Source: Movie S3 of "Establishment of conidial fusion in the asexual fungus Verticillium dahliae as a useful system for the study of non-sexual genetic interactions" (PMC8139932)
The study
The authors study contacts between conidia (asexual spores) and conidial germlings (germinated spores) of Verticillium dahliae, a plant-pathogenic fungus with no known sexual stage. They ask whether and how such cells join, what this depends on, and what happens to their nuclei, using time-lapse imaging of living cells.

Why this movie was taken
It is part of the basic description of how neighbouring cells interact, here in a pairing of two different wild-type-derived isolates of the same vegetative compatibility group. Strain Ls.17 expresses histone H1-mCherry (red, nuclei) and strain Cf.38 expresses histone H1-sGFP (green, nuclei), so colour tells the strains apart. Conidia are mixed 1:1 and incubated in water without nutrients. Single panel: red and green widefield fluorescence over a grey transmitted-light image. The printed clock runs from 00:00 to 03:30 h over 22 frames, about 10 min apart. No scale bar is shown in the frames.

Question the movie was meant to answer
How do cells of the two strains change shape and position relative to each other over time, and what do their labelled nuclei do?

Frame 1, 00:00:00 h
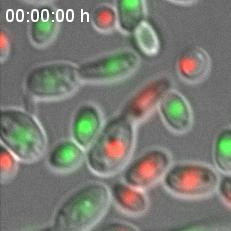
Two strains of *Verticillium dahliae* share this field as conidia and young germlings. Each cell is a walled compartment, most with one visible nucleus, whose chromatin carries histone H1 tagged with mCherry (Ls.17) or sGFP (Cf.38). In many ascomycetes, crowded, starved conidia grow short conidial anastomosis tubes toward one another; walls are remodelled at the contact, membranes fuse and cytoplasm becomes continuous. Plain water favours such contacts over sustained hyphal growth, and here the two histone labels can reveal whether nuclei of different origin come to share a cell. Both isolates belong to one vegetative compatibility group, so a strong incompatibility reaction is not expected.

At the start, the strains are intermingled and I see no cell clearly holding both labels. Many conidia are still small ovals with a compact nucleus, while others are swollen or elongated, and their H1 signal is often weaker or more diffuse. A large Ls.17 cell narrows at one end into a neck toward an elongated H1-mCherry cell, and two Cf.38 conidia lie close against its flank. A slender bridge also seems to link two swollen Cf.38 cells. These links could be fusion tubes, germ tubes or budding-like conidiation; touching walls alone do not show fusion.

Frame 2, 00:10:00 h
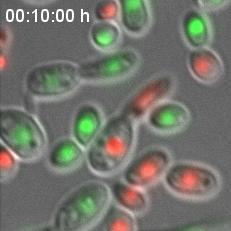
The population is sorting into cells held in place and cells that are still loose. These conidia have no motility of their own, so the loose ones are probably carried by Brownian motion and slight flow. A Cf.38 conidium now lies end to end with an Ls.17 conidium, and another sits against a different Ls.17 cell. The Cf.38 conidium beside the elongated Ls.17 cell has swung so that one pole points at that cell's base, which suggests at most a weak attachment rather than a fused wall.

By contrast, the necked Ls.17 pair, the two Cf.38 conidia on its flank and the bridged Cf.38 cells barely move. That fits wall adhesion or a physical link, though contact with the substrate could also hold them. Nuclei stay in their own cells, none visibly enters a neck or bridge, and no cell clearly carries both histone labels. Ten minutes is enough to rearrange loose spores, but I see no clear tube growth or nuclear transfer.

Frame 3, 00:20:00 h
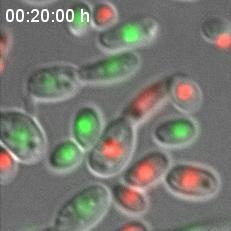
Loose contacts are still breaking and reforming, so touching alone has not committed these conidia to fusion. The end-to-end pair of Cf.38 and Ls.17 conidia has come apart; loose spores move too far in ten minutes to be traced, so I cannot say where either partner went. An Ls.17 conidium, possibly that partner, now rests at the free tip of the elongated Ls.17 cell. The Cf.38 conidium beside that cell has drifted away from its flank, supporting the earlier reading of weak attachment. Such quick separation argues against a shared wall or continuous cytoplasm, and drift explains it better than growth.

The necked Ls.17 pair, its two Cf.38 neighbours and the bridged Cf.38 cells have held together for 20 minutes, strengthening the case for adhesion or a structural link. The nucleus of the large Ls.17 cell shifts only slightly, away from the neck, so nothing suggests passage through it. The new tip contact involves two Ls.17 cells, and I still see no cell clearly carrying both histone labels.

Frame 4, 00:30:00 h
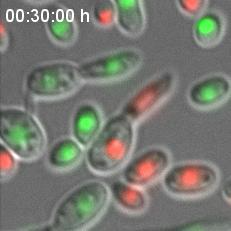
The tip contact between the two Ls.17 cells was also temporary: the round conidium has gone, and the elongated cell's tip is bare and intact, with no scar. The two had probably only brushed together, since joined walls would not be expected to part so cleanly. The tip is slightly narrower and further out than before the touch, which may be slow tip growth, though a focus change could also do this. Other loose conidia have been reshuffled too, and a Cf.38 and an Ls.17 spore now lie close together at the field edge, too recently to mean much.

The anchored cells hold their places, including the necked Ls.17 pair with its Cf.38 neighbours and the linked Cf.38 cells. An Ls.17 cell also stays pressed against the large, swollen Cf.38 cell, yet each keeps its own histone label, so lasting contact between strains has not visibly led to nuclear exchange. In that swollen cell the H1-sGFP signal looks more irregular between dark inclusions, perhaps vacuoles or lipid bodies indenting the nucleus, though focus could contribute. No nucleus enters a neck or bridge.

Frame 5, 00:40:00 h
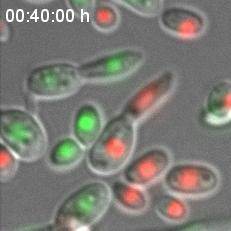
The elongated Cf.38 cell is probably starting to grow at its free tip. Its rounded end has become tapered and sits a little further out, while its base and neck stay put, so drift does not explain it; the step is small and focus may contribute. The neighbouring Ls.17 tip also looks slightly more drawn out. Such change at one pole is what polarised delivery of membrane and wall material would produce.

Loose conidia keep turning over around the settled cells. The Cf.38 conidium that lay beside an Ls.17 spore at the field edge is gone, leaving a lone Ls.17 conidium there, and another Ls.17 conidium has arrived beside the settled Ls.17 group. Ten minutes is enough for whole spores to come and go, so drift explains these exchanges.

At the opposite edge from the settled Cf.38 cells, H1-mCherry and sGFP signals now appear within or over one outline. This is not yet evidence of a shared cytoplasm: its distorted, bright edge suggests overlapping cells, or a spore that moved between channel exposures. The necked Ls.17 pair and linked Cf.38 cells hold position, and no nucleus enters a neck. The swollen Cf.38 cell's H1-sGFP stays patchy, which fits inclusions shifting around its nucleus.

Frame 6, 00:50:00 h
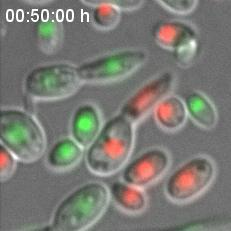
The elongated Cf.38 cell keeps extending its free tip. The end has drawn out further into a narrow point over the last ten minutes, in the same direction as before, with its base and nucleus in place, so growth is now more likely than a change of focus. The neighbouring Ls.17 tip has not moved on.

Loose conidia are still making brief contacts, and a chain of three now spans both strains. A rounded Ls.17 conidium has settled against the flank of the elongated Ls.17 cell, with a Cf.38 conidium on its far side. Each has an intact outline and a single nucleus in its own label, so this is apposition, not fusion. The outline that carried both labels is gone; these two spores may be what overlapped there, though I cannot trace them. A similar distorted bright body now overlies another Ls.17 conidium, probably a second spore moving during exposure.

One Ls.17 conidium of the settled group has pivoted and its small neighbour has left, so that contact was also loose. In the large Ls.17 cell, a clear round body stands out between nucleus and neck, probably a vacuole, though focus may contribute. The swollen Cf.38 cell's H1-sGFP looks more compact again, so its patchiness was not a lasting nuclear change.

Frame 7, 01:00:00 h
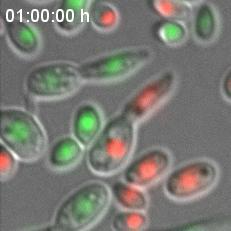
The elongated Cf.38 cell is now clearly growing at its tip: a slim projection stands out from the tapered end, the third step in the same direction since 00:30, while the base and bridge stay still. It is the only anchored cell with clear growth in this interval; the elongated Ls.17 tip has paused.

The three-cell chain between strains has come apart within ten minutes: both the rounded Ls.17 conidium and the Cf.38 conidium have gone, leaving the elongated Ls.17 cell's flank smooth, with no peg or scar. That was adhesion too weak to hold against drift, not an early step of fusion. Replacement contacts form just as fast. An Ls.17 conidium now abuts the settled Ls.17 pair, and a Cf.38 conidium sits beside an Ls.17 spore near the field edge. Its bright, one-sided rim supports reading the earlier distorted body as a tilted or overlapping spore, though I cannot trace it with certainty.

The necked Ls.17 cells and their Cf.38 neighbours still hold. In the large Ls.17 cell the clear round body persists on the neck side, strengthening the vacuole interpretation; the compact nucleus lies between it and a second clear region, and does not approach the neck. H1-mCherry and H1-sGFP remain in separate cells after an hour.

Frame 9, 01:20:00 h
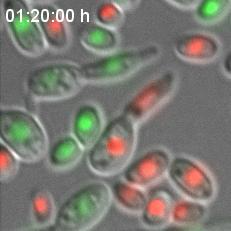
The elongated Cf.38 cell has turned its growing tip into a distinct tube. The end has drawn out into a narrow, blunt extension, about half a conidium's length beyond where the rounded tip stood at 00:30, while the base and bridge stay put, so drift cannot explain the change. The steps have been similar in each interval, as expected of steady polarised growth. Probably vesicles are delivering membrane and wall material to the tip, fed by stored reserves. The tube could be a fusion tube or a germ tube; it runs along the cell's own axis, without a clear turn toward a partner. Its H1-sGFP nucleus stays in the cell body.

The neighbouring Ls.17 tip has not lengthened; a round Ls.17 conidium touched it and left within ten minutes. Other Ls.17 conidia have gathered into a five-cell cluster, one pivoting at its pole, which fits sticky walls rather than fusion. In the large Ls.17 cell the clear region at the base has faded, probably through vacuole rearrangement or focus, and the nucleus shifts slightly neckward without entering the neck. The labels remain in separate cells.

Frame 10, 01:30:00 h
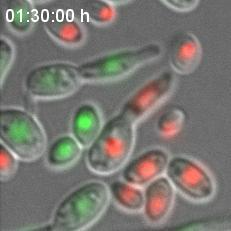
The elongated Cf.38 cell keeps lengthening its tube. The tip has moved out by about the same small step as in each earlier interval, and its end is rounder while the base, bridge and nucleus hold still, so this is continued tip growth rather than a change of focus. Slow extension is plausible for a cell building wall from reserves in plain water. The tube still makes no contact, and the neighbouring Ls.17 tip is unchanged; a loose Ls.17 conidium drifting near both is not a target I can infer.

The adjoining Cf.38 and Ls.17 conidia near the upper edge have separated, and one Ls.17 cell has left the five-cell cluster while another rotated, confirming that these contacts were weak. By contrast, the slender link between the swollen Cf.38 cell and the oval Cf.38 cell behind the tube-forming one persists, but no nucleus enters it.

In the large Ls.17 cell, the nucleus has shifted back slightly from the neck, so the earlier neckward shift was not the start of migration. Neither label has appeared in the other strain's cells.

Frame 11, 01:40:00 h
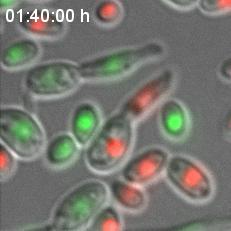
The elongated Cf.38 cell is still building its tube by slow growth at the tip. The blunt end has moved a little further out, with a slight bend, while the base and bridge hold still. The H1-sGFP nucleus stays in the cell body, so the tube is growing ahead of any nuclear movement. The Ls.17 conidium that was nearby has gone and the tube did not turn after it; the neighbouring Ls.17 tip has not clearly lengthened.

A Cf.38 conidium now lies by that Ls.17 cell's flank, where an Ls.17 conidium floated before. This is almost certainly a different spore, not a nucleus changing label. The Ls.17 cluster has lost another member, and an Ls.17 conidium, perhaps the same one, now rests against the tailed Cf.38 cell. In the large Ls.17 cell the nucleus barely moves, and no cell clearly holds both labels.

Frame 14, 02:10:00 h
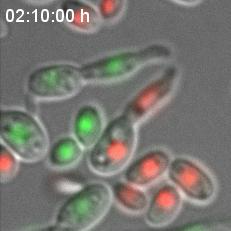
The elongated Cf.38 cell and the elongated Ls.17 cell now appear to be growing toward each other. The Cf.38 tube has lengthened and its end curves down toward the Ls.17 tip, which has itself drawn out into a narrow, blunt extension. Both gained gradually over the half hour while their bases held, and the gap is clearly narrower, so growth explains this better than drift. This revises my reading of the tube as an axial outgrowth without a partner: homing of two fusion tubes is now more likely, though chance convergence of germ tubes is possible. In Neurospora, germling tips are thought to steer by secreting and sensing a signal whose identity is still unknown (PMC6455062); whether that happens here is a guess.

The tips do not touch, and both nuclei stay behind in the cell bodies, so polarised growth precedes any nuclear movement. Meanwhile an Ls.17 and a Cf.38 conidium met beside the Ls.17 cell and were gone within ten minutes, and another Ls.17 conidium joined the cluster. No cell clearly holds both labels.

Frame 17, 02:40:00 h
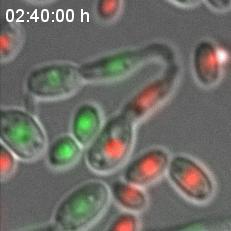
The Cf.38 and Ls.17 tubes have met end to end, joining the two strains' cells in a hooked bridge. The Cf.38 tip did most of the closing: it kept bending toward the Ls.17 tip, reached it about 20 minutes into the interval and stayed there, while the Ls.17 tip also kept growing, but more slowly. Such a sharp turn ending exactly on the partner's tip strengthens the case for homing between fusion tubes over chance convergence.

The outlines now run together with a slight kink at the junction. The cells are probably sealing their walls and may be starting to dissolve them, as in other ascomycetes, but transmitted light cannot show whether the membranes have fused. Histone H1 stays mostly with chromatin, so it would not readily report cytoplasmic mixing. Both nuclei remain in their cell bodies, so contact precedes any nuclear passage.

Meanwhile an Ls.17 conidium in the cluster pivoted and detached, again showing the weakness of simple wall contact.

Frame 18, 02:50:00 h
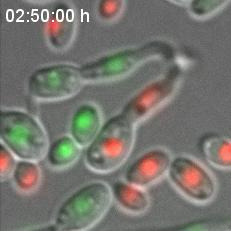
The Cf.38 and Ls.17 tubes stay joined tip to tip, so this contact has now outlasted the brief touches that loose conidia make. Neither tube grows past the other, yet the joined tubes look slightly longer along their curve, so extension has probably not stopped at contact; the gain is small and the join is partly hidden. The walls at the junction are probably being bonded and remodelled now. A bright body with no histone label hides the join itself, so whether a pore is opening cannot be judged. It is most likely a drifting particle or out-of-focus spore; cytoplasm leaking from a failed fusion is less likely, because both cells keep their outlines and contents.

Neither nucleus moves toward the junction: H1-sGFP and H1-mCherry stay in their own cell bodies, so ten more minutes of contact have brought no visible nuclear transfer. Elsewhere, an Ls.17 conidium leaves the cluster and another comes to rest against the swollen Cf.38 cell, turnover best explained by drift.

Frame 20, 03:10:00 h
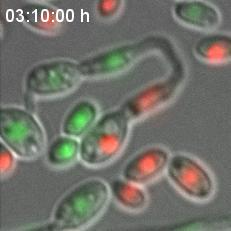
The Cf.38 and Ls.17 tubes now form one smooth bridge that is still getting longer, by about a tenth in twenty minutes. The bright body had gone by 03:00, leaving no gap, scar or collapsed cell, so it was a passing particle or spore and not a leak. The earlier kink has rounded into an even curve with no visible cross-wall, but at this resolution a thin septum or closed pore would not show.

As the bridge lengthens it bows outward, and the large Ls.17 cell swings toward its Cf.38 neighbours, tilting one. Continued wall growth in the bridge is probably pushing the two germlings apart; flow could move the cells but would not lengthen the tube. In *Fusarium oxysporum*, growing fusion tubes can likewise push touching germlings apart (PMC5937734). The join holds under this load.

Neither nucleus enters the bridge; the H1-mCherry nucleus of the elongated Ls.17 cell only tilts and moves with its cell. Cytoplasmic continuity is now plausible but unproven. The Ls.17 conidium beside the swollen Cf.38 cell left within ten minutes, while the bridge has persisted.

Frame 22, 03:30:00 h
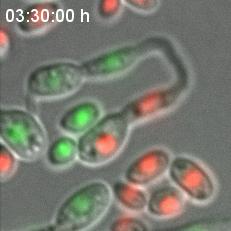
The Cf.38 and Ls.17 cells stay joined through a smooth bridge that keeps lengthening. Contact has lasted about an hour, and the bridge is now nearly a third longer than when the tips met, so its wall is still growing. It lengthens about as fast as the two tips together advanced before contact. The nuclei are also further apart, and the bridge shows no visible cross-wall or side branch. This favours anastomosis, but an open pore remains unproven.

Both nuclei stay in their cell bodies, with H1-mCherry in the elongated Ls.17 cell steady. H1-sGFP has not entered that nucleus: its faint rise in that channel is no greater than in unjoined Ls.17 cells. Absence of exchange does not argue against fusion. In *V. dahliae*, most self and compatible fusions stay viable without nuclear migration, although compatible partners always mix cytoplasm (PMC8385987).

The upper Cf.38 conidium keeps pivoting on the large Ls.17 cell's flank, so this long contact is probably flexible adhesion, not fusion. A Cf.38/Ls.17 pair near the field edge has vanished and another Ls.17 conidium drifts into the cluster. The recording ends with the strains bridged, but no nucleus has visibly been exchanged.

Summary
*Verticillium dahliae* conidia cannot swim, so in plain water chance first brings them together and wall adhesion briefly holds some of them. Throughout, loose Ls.17 and Cf.38 conidia touched and parted, often within ten minutes and without scars, while larger linked cells stayed anchored. From about 00:40 an elongated Cf.38 cell grew steadily at its free tip, probably fed by stored reserves, and by 01:20 it had a distinct tube. An elongated Ls.17 cell drew its tip out slightly by 00:40, paused, and resumed growth from about 01:50. By 02:10 the Cf.38 tube was curving toward it, so I read them as homing fusion tubes. Their tips met at about 02:30. The kinked junction smoothed into an even bridge by 03:10 and persisted to 03:30, lengthening by nearly a third while the large Ls.17 cell swung aside. In other ascomycetes, walls then dissolve and membranes fuse; the pore itself is not visible here. H1-sGFP and H1-mCherry nuclei stayed in their own cells throughout.

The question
The movie answers the first half clearly for one pair of cells. Two anchored cells of different strains extended tubes (Cf.38 from about 00:40, Ls.17 mainly from 01:50), converged, met tip to tip (02:30) and remained bridged (to 03:30), whereas loose conidia only drifted, pivoted and separated. It answers the nuclear half partly: each nucleus stayed in its cell body with small shifts, none entered the bridge, and no cell convincingly held both labels. The mixed signal at 00:40 was probably overlap or movement between exposures. Anastomosis is likely, but cytoplasmic continuity is unproven: in a companion recording with cytoplasmic GFP, cells already in contact waited at least 20 minutes before GFP crossed. Later migration cannot be excluded. In other work on this species, most self and compatible fusions showed no nuclear migration over up to 24 hours, and all compatible ones mixed cytoplasm (PMC8385987).

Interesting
1. The bridge kept lengthening after contact, at about the pace of the two tips before it, and the cells moved apart. Wall growth probably continues after joining and pushes them; in *Fusarium oxysporum*, fusion tubes can push touching germlings apart (PMC5937734). I am confident of the lengthening, less of its cause. Marking wall deposition with a pulse of dye would show where the new wall is added.

2. The Cf.38 tube grew roughly three times as far as the Ls.17 tube and did most of the turning. One partner may start earlier or respond more strongly, or this may be chance or strain difference. Confidence is low from one pair. Scoring many pairs, including same-strain pairs and swapped labels, would tell.

3. Both fusing cells were narrow cells attached to larger ones by constricted necks, so they are probably germ-tube cells still joined to their parent conidia, and the bridge may link a chain of five cells. Wild-type *V. dahliae* keeps one nucleus per cell (PMC8385987), and each cell here shows one, so septa at the necks are likely. If their pores are open, fusion would join whole germlings; if closed, only end compartments. Septum staining and a cytoplasmic or photoactivatable fluorescent protein would test both necks and bridge.

